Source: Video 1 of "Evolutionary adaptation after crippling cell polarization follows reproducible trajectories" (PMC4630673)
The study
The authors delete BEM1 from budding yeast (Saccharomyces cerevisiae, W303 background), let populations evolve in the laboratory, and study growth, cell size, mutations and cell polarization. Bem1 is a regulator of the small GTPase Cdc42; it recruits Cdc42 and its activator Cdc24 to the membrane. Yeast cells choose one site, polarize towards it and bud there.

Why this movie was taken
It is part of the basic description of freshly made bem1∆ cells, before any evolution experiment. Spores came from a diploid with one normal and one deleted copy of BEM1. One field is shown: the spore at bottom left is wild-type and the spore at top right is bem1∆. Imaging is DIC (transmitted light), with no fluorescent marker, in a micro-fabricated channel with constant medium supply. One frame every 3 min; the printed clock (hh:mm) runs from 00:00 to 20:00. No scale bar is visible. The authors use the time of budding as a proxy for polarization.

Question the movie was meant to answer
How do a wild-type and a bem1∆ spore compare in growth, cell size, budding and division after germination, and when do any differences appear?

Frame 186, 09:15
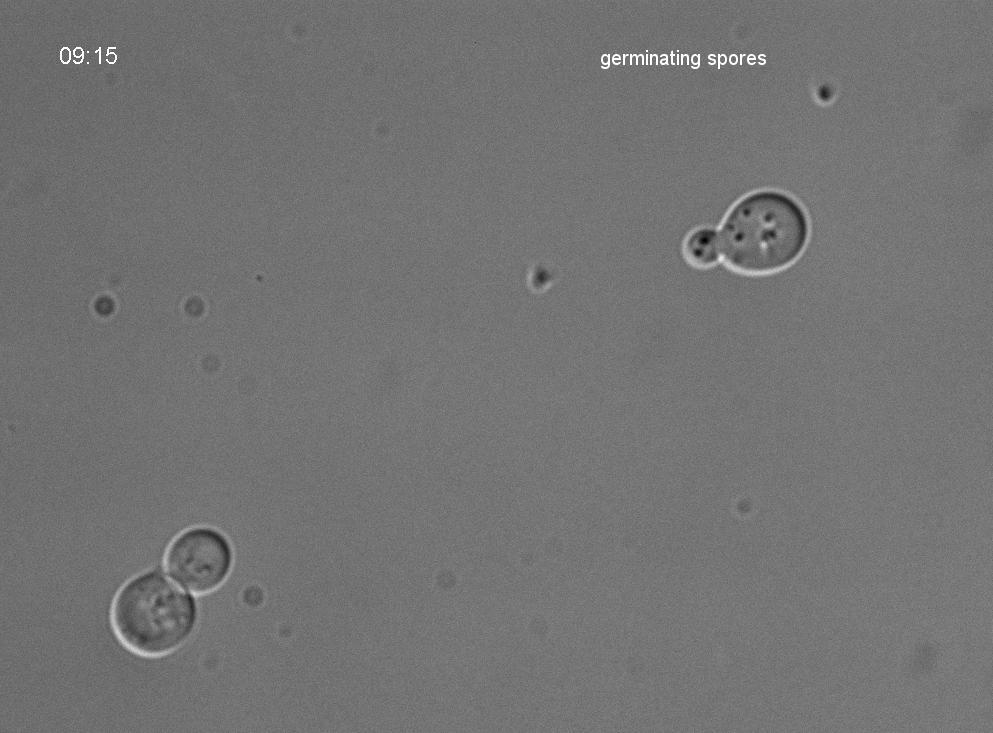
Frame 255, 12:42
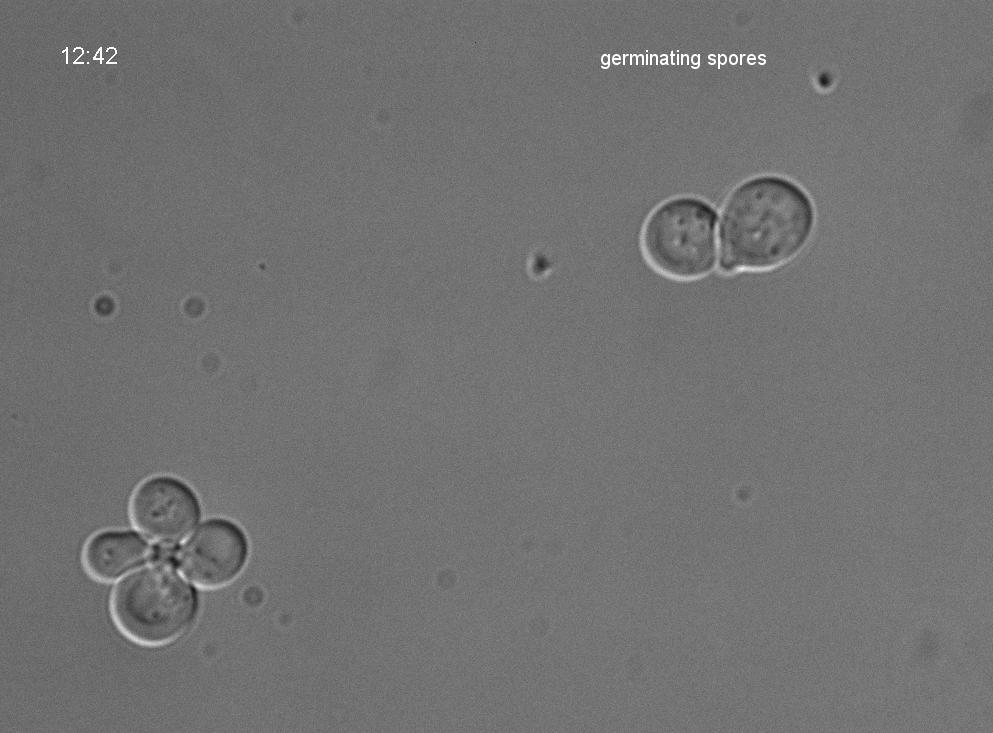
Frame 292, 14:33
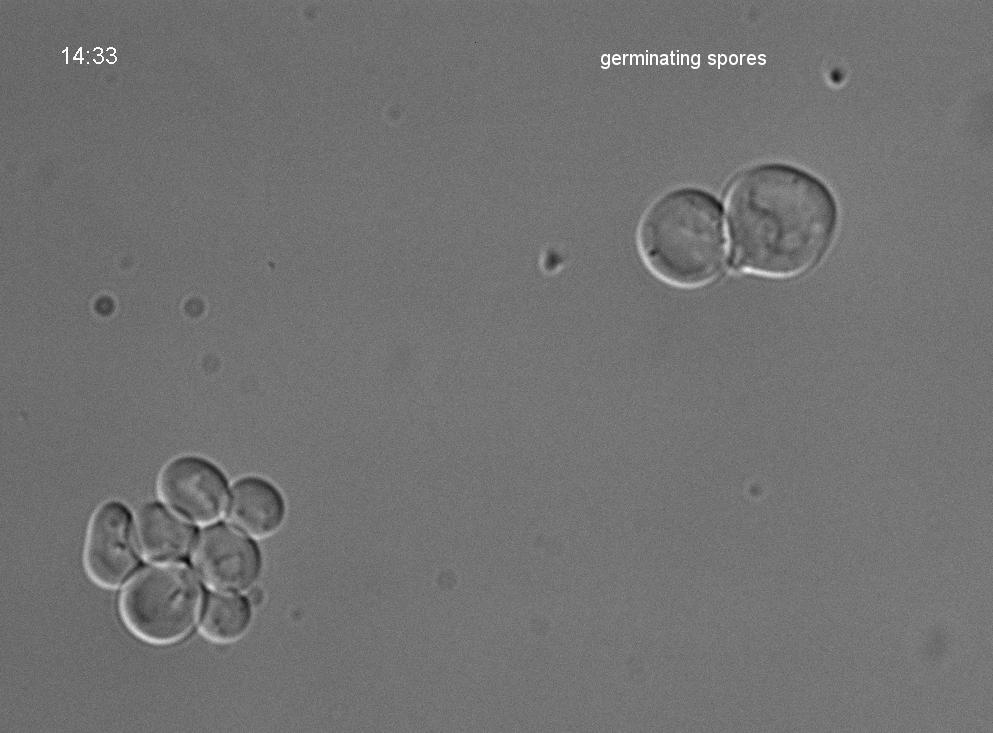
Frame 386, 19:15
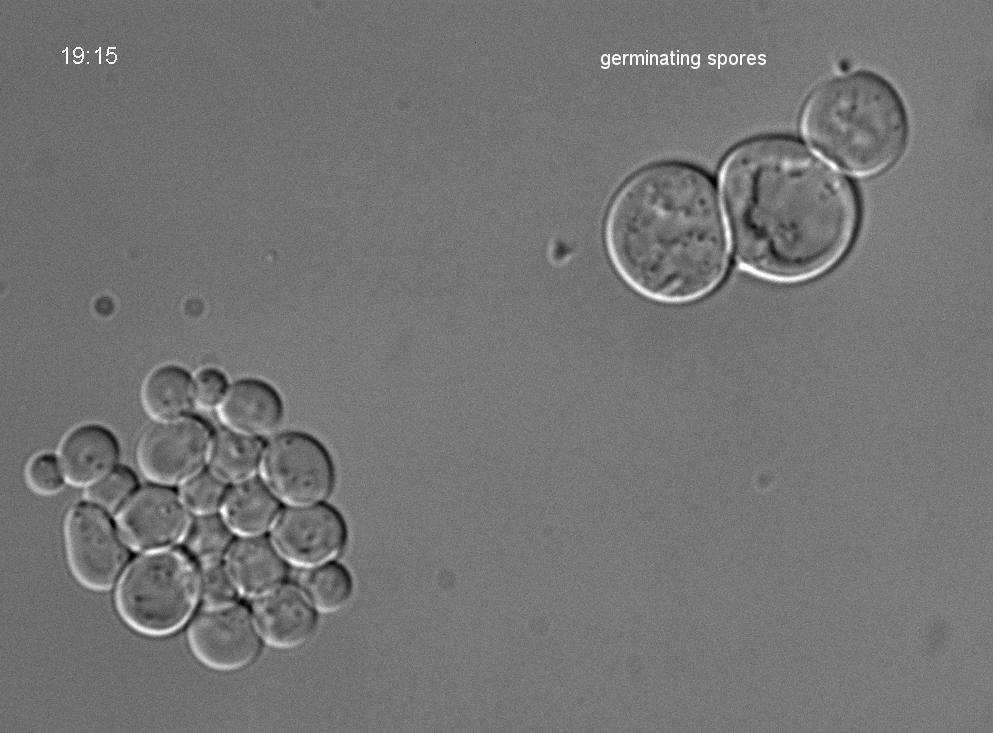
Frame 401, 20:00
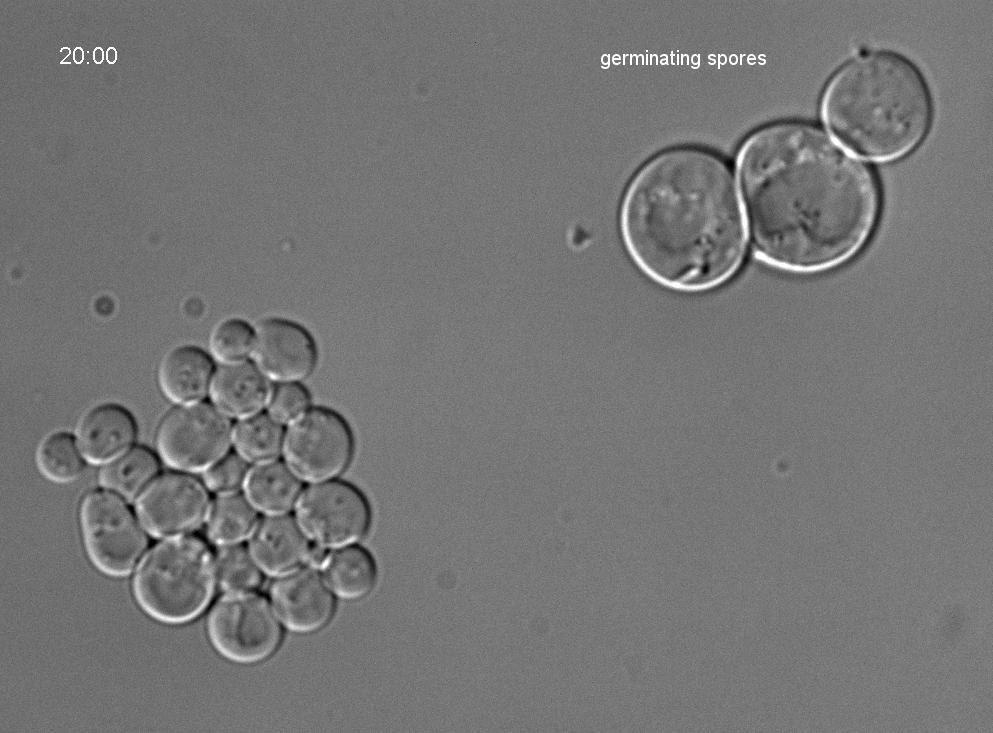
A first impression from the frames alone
A stalled projection appears when a normal cycle would have budded again, then is absorbed by swelling. Seen: a small projection forms beside the old neck at about 11:30-12:00, persists as a corner through about 14:15, and is smoothed into the rounded outline by about 15:24-16:00. It arises about 2.75-3.25 h after the first bem1∆ bud, close to the roughly 2.5 h between the first and next wild-type buds. Inference: the bem1∆ mother may have passed Start near normal time, begun polarizing at the cue-marked site, then lost the patch and spread growth around the surface. That would place the failure in maintaining polarity rather than in cell-cycle entry. A passive fold at the neck or a remnant of the mother's tapered shape is the main alternative.

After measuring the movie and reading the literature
One mutant yeast starts a bulge, abandons it
In one film, a yeast mother cell lacking the polarity protein Bem1 began growing outward beside its last bud about half an hour after that bud stopped growing, made no bud there, swelled for about six hours and finally budded somewhere else.

What cannot be shown comes first. The film is DIC without a marker, so neither an active Cdc42 patch, nor its loss, nor passage of Start can be tested in this cell. What follows concerns one mother.

The outgrowth is there. After the first bud both neck notches are open. From about 11:06-11:30 the lower one fills, from 11.0±0.6 to 5.6±0.8 px on average, against 14.9 to 13.8 for the upper. The upper notch is not a perfect control: it fell about 3 px from its peak at the same moment, probably partly a focus change. The images decide it: a rounded corner of the mother, absent at 11:03, pushes along the daughter's wall by 11:30. It forms no bud. Over four hours it is taken into a lengthening contact (58 to 105 px) while the daughter swells beside it. The mother buds at 17:48 elsewhere.

A remnant of the old taper is unlikely, since the notch was smooth before. A passive crease is less likely because daughter area was flat at onset, but it is not excluded. The bulge began 20-30 minutes after bud growth ended, 2.65 h after the first bud; the single wild-type mother rebudded beside its old neck after 2.45 h. I infer an abortive polarized attempt at the neck side, about 65%. The first reader's fuller claim, Start passed and then patch lost, I put at 30%: growth before Start through a Bem1-independent pool fits the same timing.

The source paper already calls bem1∆ polarization 'often abortive'. Figure 4C plots a first Spa2 spot in bem1∆ mothers (N=16) no later than in wild type (about 39 against 49 min, my reading), then about 314 spot-free minutes, resembling this cell. Two things speak against a simple match: Video 5's bright neck spot persists rather than disappears and makes no clear bulge, and this cell's second bud arose after a taper of only 3-9 minutes. Figure 1D shows no bem1∆ bar near this cell's roughly 415 min.

The neck-side bulge repeats in none of three other bem1∆ movies, one of them unscorable; two Video 2 cells make corners without buds, not shown to be at old necks. The nearest other paper reports unstable poles and repeated attempts in bem1 cdc24 lipid-binding mutants, with early Whi5 export but delayed polarization.

What is left as new is small: a wall projection visible in DIC in one cell, which budding-only scoring would miss. Spa2 or Gic2-PBD with Whi5 in many germinating bem1∆ spores would settle it.

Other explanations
1) Polarized growth before Start (left over from division, or the Bem1-independent early pool described in PMC5536948): FOR, onset within about 30 min of the end of bud growth; AGAINST, the wild-type mother buds at the same delay, so timing cannot separate the two. About 35%, counted within the 65% above. 2) Passive crease as two swelling cells press together: FOR, the contact lengthens and the upper notch also shallowed by about 3 px; AGAINST, daughter area was flat at onset and the images show an outward, rounded corner on one side only. About 15%. 3) Wall weakness or turgor bulge at the bud scar: not excluded; bem1∆ cells often lyse. About 10%. 4) Remnant of the first taper: AGAINST, smooth open notch at frames 212-222. About 5%. 5) Focus or rotation artefact: focus does change, but the corner is visible for about three hours. About 5%.

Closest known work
PMC4630673 (source, opened): abortive Spa2 polarization in bem1∆ with timing (Figure 4C); same mutant, marker instead of wall shape. Nearest other paper: PMC13434654 (opened): bem1-lip cdc24-lip point mutants, unstable pole in 38% of cells, repeated Sec3 attempts, Whi5 export faster than wild type; but there first polarization is delayed, unlike the near-normal timing suggested here, and the mutant is not a null. PMC5536948 (opened): Bem1-independent metastable pool before Start, stable Bem1-dependent site after it. PMC10579396 (opened in passages): Cdc42 dosage model and growth of bem1∆; no projections in the passages read. Left as new: only the DIC-visible, unfinished neck-side bulge in one germinated bem1∆ mother.

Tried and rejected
Inscribed-circle polar map: too noisy after watershed cuts, not used for the projection. My earlier statement that the upper notch 'barely changes' was too strong: it dropped about 3 px from its peak. Remnant taper rejected from frames 212-222. Video 5's persistent neck spot rejected as proof of patch loss, because it persists. Video 3 and Video 4 not scorable for shape. Five searches found no paper on such DIC projections; a narrow search, so weak evidence of absence.

